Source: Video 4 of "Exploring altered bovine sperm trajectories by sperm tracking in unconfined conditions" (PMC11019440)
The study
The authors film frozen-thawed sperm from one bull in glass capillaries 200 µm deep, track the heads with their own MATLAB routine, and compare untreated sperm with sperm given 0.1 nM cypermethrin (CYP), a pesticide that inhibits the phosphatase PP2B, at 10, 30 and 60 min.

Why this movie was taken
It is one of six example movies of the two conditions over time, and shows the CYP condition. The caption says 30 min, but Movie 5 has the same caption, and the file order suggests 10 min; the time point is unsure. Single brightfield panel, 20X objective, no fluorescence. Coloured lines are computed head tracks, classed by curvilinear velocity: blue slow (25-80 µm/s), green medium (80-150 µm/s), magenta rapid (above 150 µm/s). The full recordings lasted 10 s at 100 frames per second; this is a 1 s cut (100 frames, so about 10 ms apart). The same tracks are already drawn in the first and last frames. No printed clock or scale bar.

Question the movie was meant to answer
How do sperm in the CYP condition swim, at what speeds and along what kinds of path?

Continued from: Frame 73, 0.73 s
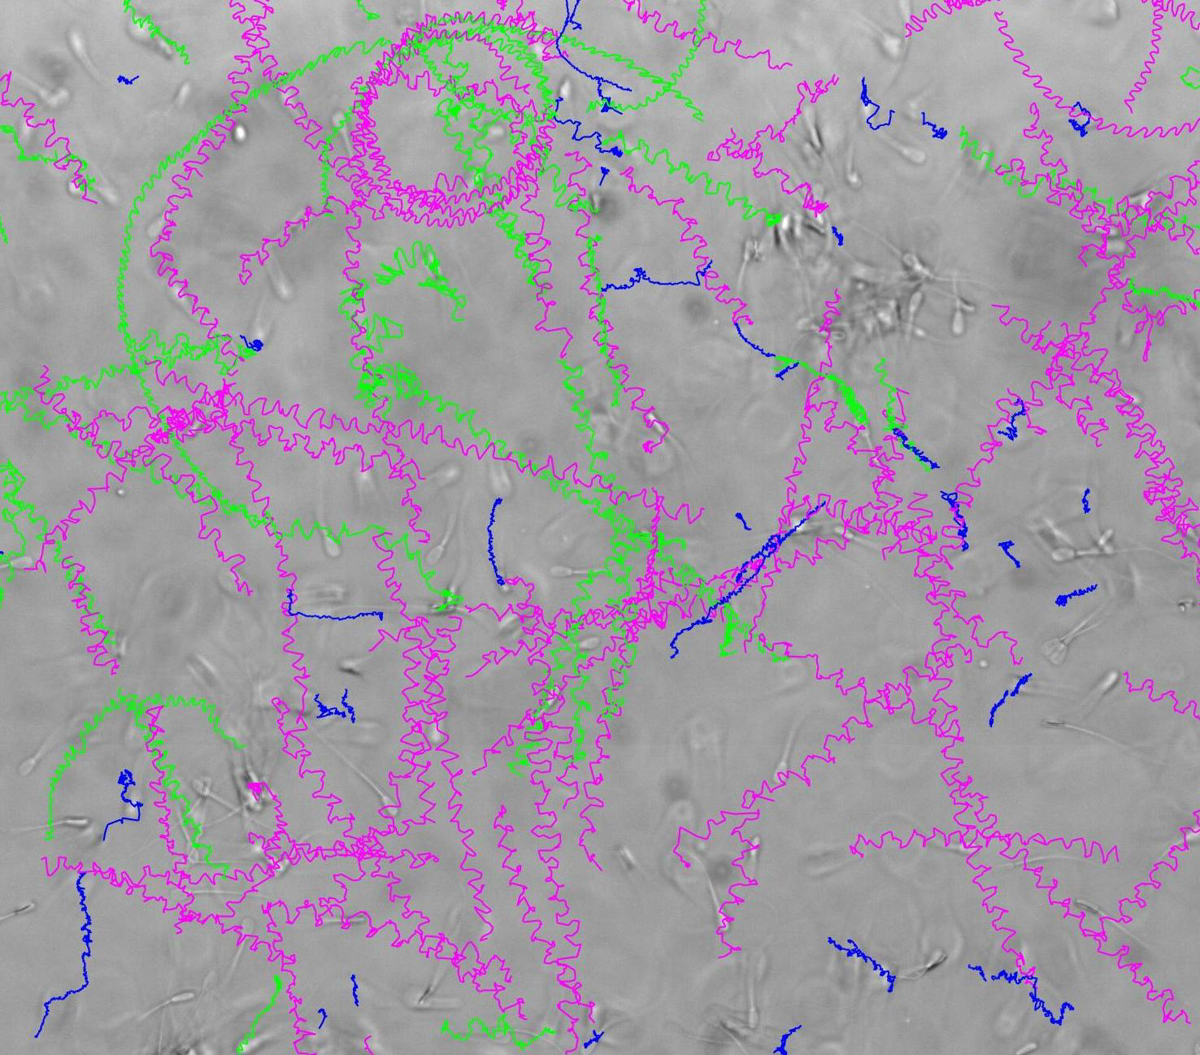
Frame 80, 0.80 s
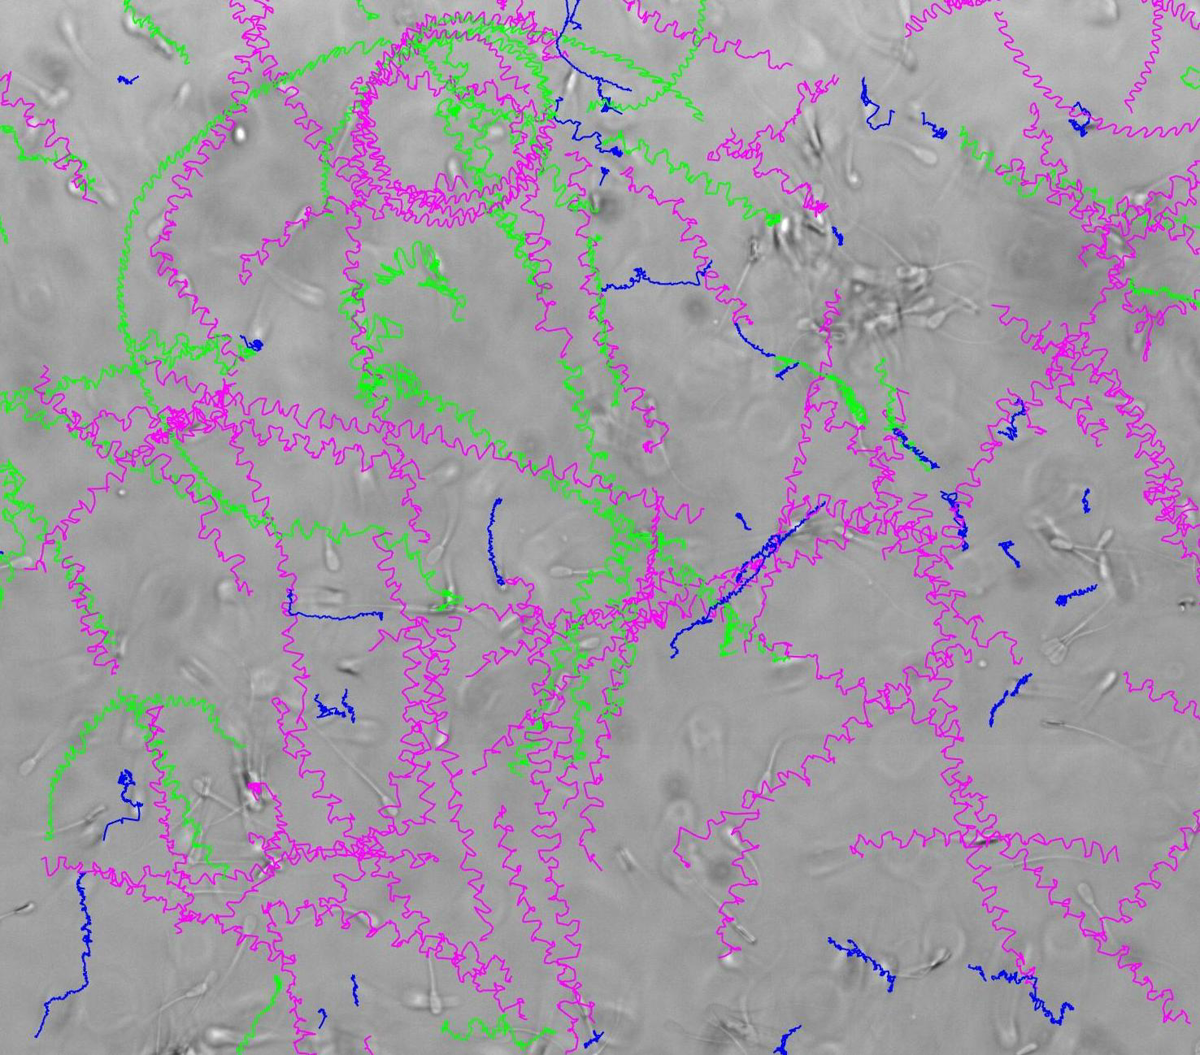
The cell on the clump's outer side completes another turning cycle while its body axis swings. Its head is broad and upright at 0.73-0.74 s, narrow from 0.75 to about 0.78 s, then broad again by 0.79-0.80 s, with the body now nearly level and the head end toward the clump. This return to a broad view takes about 50-60 ms, its usual rhythm. The level posture resembles that at 0.46 s, but the head now lies well over one head length farther along the clump, so the swing repeats around a moving cell, not a fixed point.

Near the lower edge, another sperm goes from narrow and dark to broad with little travel.

In the splayed group, the swimmer that had stalled over a held head slides past it and comes out on the far side by 0.80 s, about one head length on, with its tail trailing. The contact was therefore passing, as if the held cells were obstacles and not traps. One held head keeps alternating in place beside it. A CYP effect cannot be isolated.

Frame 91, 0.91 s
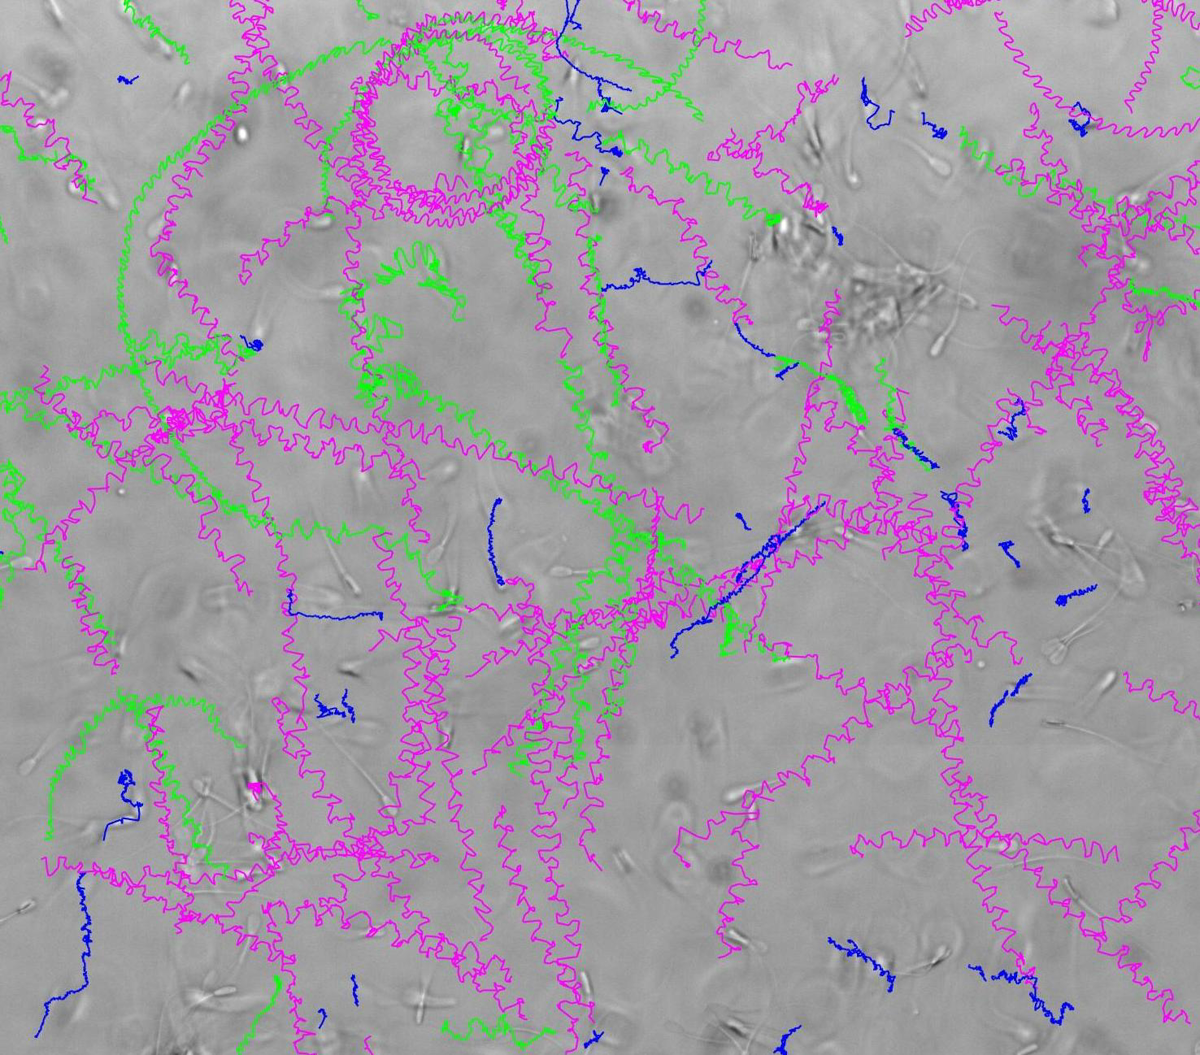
Beating flagella keep turning sperm heads through this tenth of a second, with unequal travel. In the lower open area, one head is broad from 0.80 to 0.83 s, edge-on and dark at 0.85 s, broad at 0.87-0.88 s and edge-on again by 0.91 s. Its roughly 60 ms repeat gains a little under one head length, with the tail trailing. A nearby head alternates between dark and pale as it advances more than one head length along a rapid-class track. It has followed that same track since about 0.27 s, covering more than six head lengths, so it is very probably the cell that made it. Here a rapid track does match a cell that is progressing as well as swinging.

In the splayed group, the swimmer that passed through is probably the blurred head that narrows at about 0.87 s and broadens by 0.89 s beyond the held cells; another out-of-focus sperm lay there already, so its identity is less certain. The V-shaped pair's heads stay fixed while one flagellum still bends. One second shows vigorous beating persisting under CYP, but not whether PP2B inhibition changed it.

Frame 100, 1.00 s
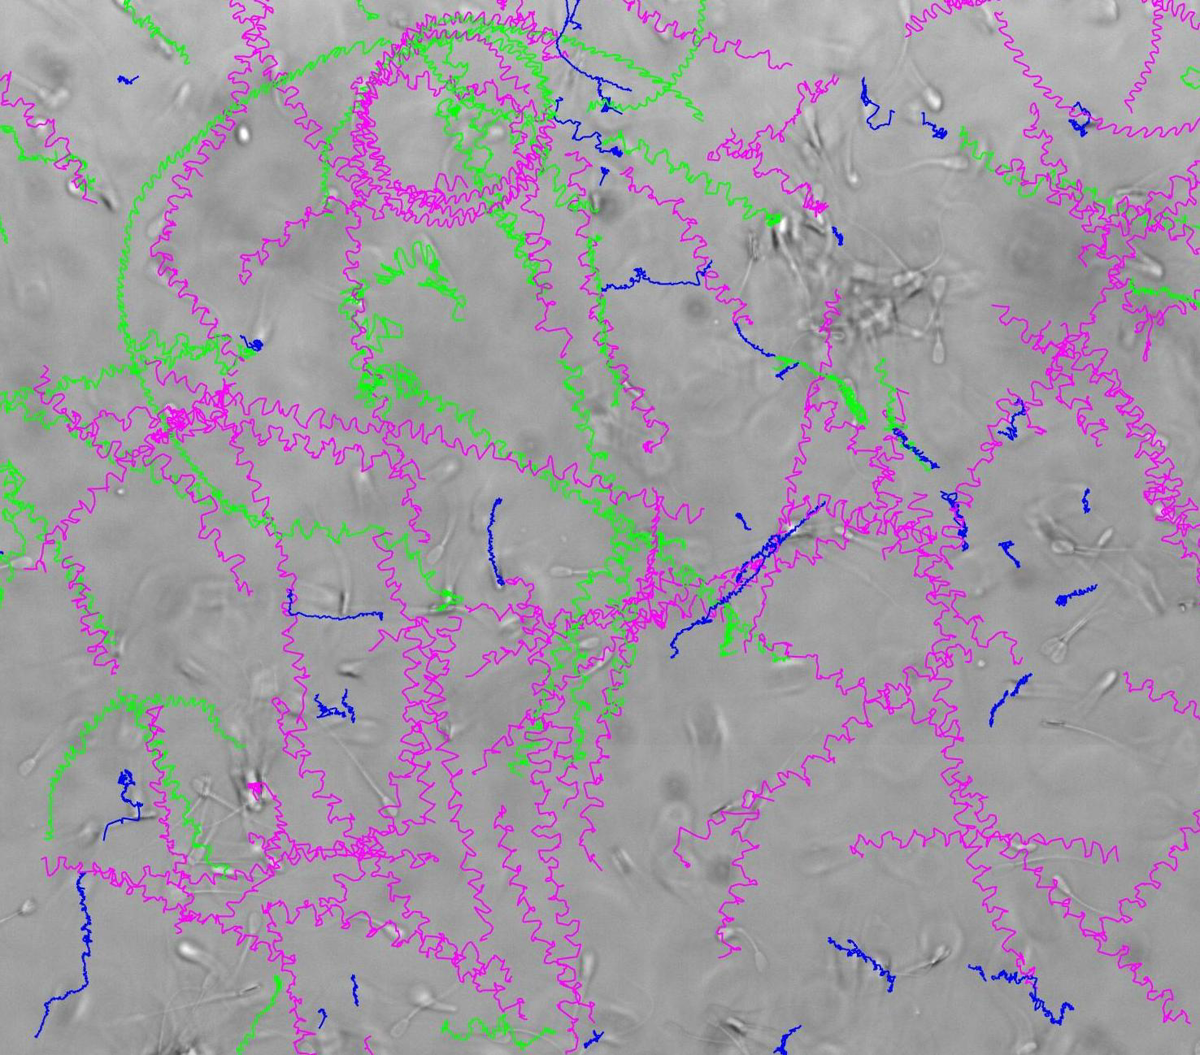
The cell on the clump's outer side completes one more turning cycle as the movie ends. Its head is broad at 0.91-0.93 s, narrow and tilted around 0.95-0.97 s, then broad and upright at 0.99-1.00 s. It shifts little in this interval, but since 0.35 s it has gained about three head lengths, roughly five per second, and it now lies in clear fluid below the held sperm it passed. The sperm that came along the clump's underside has meanwhile worked free of the corner, and at 0.99-1.00 s the two pass each other head to tail, pointing opposite ways. Their overlapping tails make the attachment of either look more likely than it is.

In the splayed group, a held head still alternates about every 50 ms, and a blurred swimmer drifts farther beyond it.

Over this second, beating persists in both travelling and held sperm, with cycles of about 50 to 70 ms that differ between cells. The tracks show slow, medium and rapid cells on zigzag, curved or looping paths, but a PP2B effect needs the untreated population for comparison.

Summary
Bull sperm swim when dynein motors use ATP to bend the flagellum, under control of calcium, cAMP and phosphorylation. PP2B belongs to that calcium-dependent control. Through this second, beating flagella turned flat heads between broad and edge-on views by rolling or rocking, each cell on its own timing, with cycles of about 50 to 70 ms. Many cells turned the beat into travel. One swimmer crossed the open area from 0.00 s at about twelve head lengths per second, another followed a rapid-class track from 0.27 to 1.00 s at about nine, and neighbours swam in opposite directions, which argues against bulk flow. Beside the large clump, two sperm moved more slowly, about five to six head lengths per second: one past its outer side, one along its underside and out at the corner, crossing at 0.99-1.00 s. A swimmer reached the splayed group near 0.62 s, stalled over a held head, and passed it by 0.80 s. Held sperm also beat: one head alternated in place about every 50 ms, and a V-shaped pair kept fixed heads while one flagellum bent about every 60 ms. The population therefore combined progressive and held but beating sperm, with others that showed no clear motion, a mixture common after freeze-thaw.

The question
The movie answers partly. The tracks, complete from 0.00 s, show slow, medium and rapid sperm in the CYP condition. Many rapid cells zigzag along straight or gently curved paths, one circles repeatedly, medium-speed cells make arcs or knotted paths, and slow cells leave mostly short tracks. The cell followed at 0.27-1.00 s links one rapid zigzag track to a live, progressive swimmer. The speed classes come from the authors' tracking. Curvilinear velocity includes head swing, so it does not measure net progress, and untracked cells prevent reliable proportions. Single untreated clips from 10 and 30 min show the same kinds of zigzag track in less crowded fields. The posted 30 min CYP clip (Movie 5) matches the untreated 30 min clip (Movie 2) in every frame compared, so it cannot serve as a separate sample. With one field per condition and an uncertain time point, any CYP effect stays unanswered.

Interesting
First, held sperm keep a rhythm close to that of swimmers, and the V-shaped pair shows the bending flagellum directly. Adhesion may limit travel without stopping dynein. I am confident of the beating, less of what holds the heads. High-speed imaging before and after gentle release would test it.

Second, neighbouring cells keep different rhythms: about 72 ms in the open-area swimmer against about 57 ms in one nearer the lower edge, each averaged over ten or more cycles. This could reflect individual calcium or energy states, or rolling in one and rocking in the other. In mouse sperm, completed and aborted rolls give the same brightness pulse (PMC4354980). The difference is fairly clear, the cause a guess. Three-dimensional imaging at several hundred frames per second, with a calcium reporter, would separate these.

Third, one rapid track repeats nearly the same ring. In other bovine sperm, an asymmetric beat without rolling gives circles, and rolling restores progress (PMC8387022). The looping is clear; that it has this cause here is a guess. Measuring rolling and beat asymmetry in circling and straight swimmers, with and without CYP, would test it.

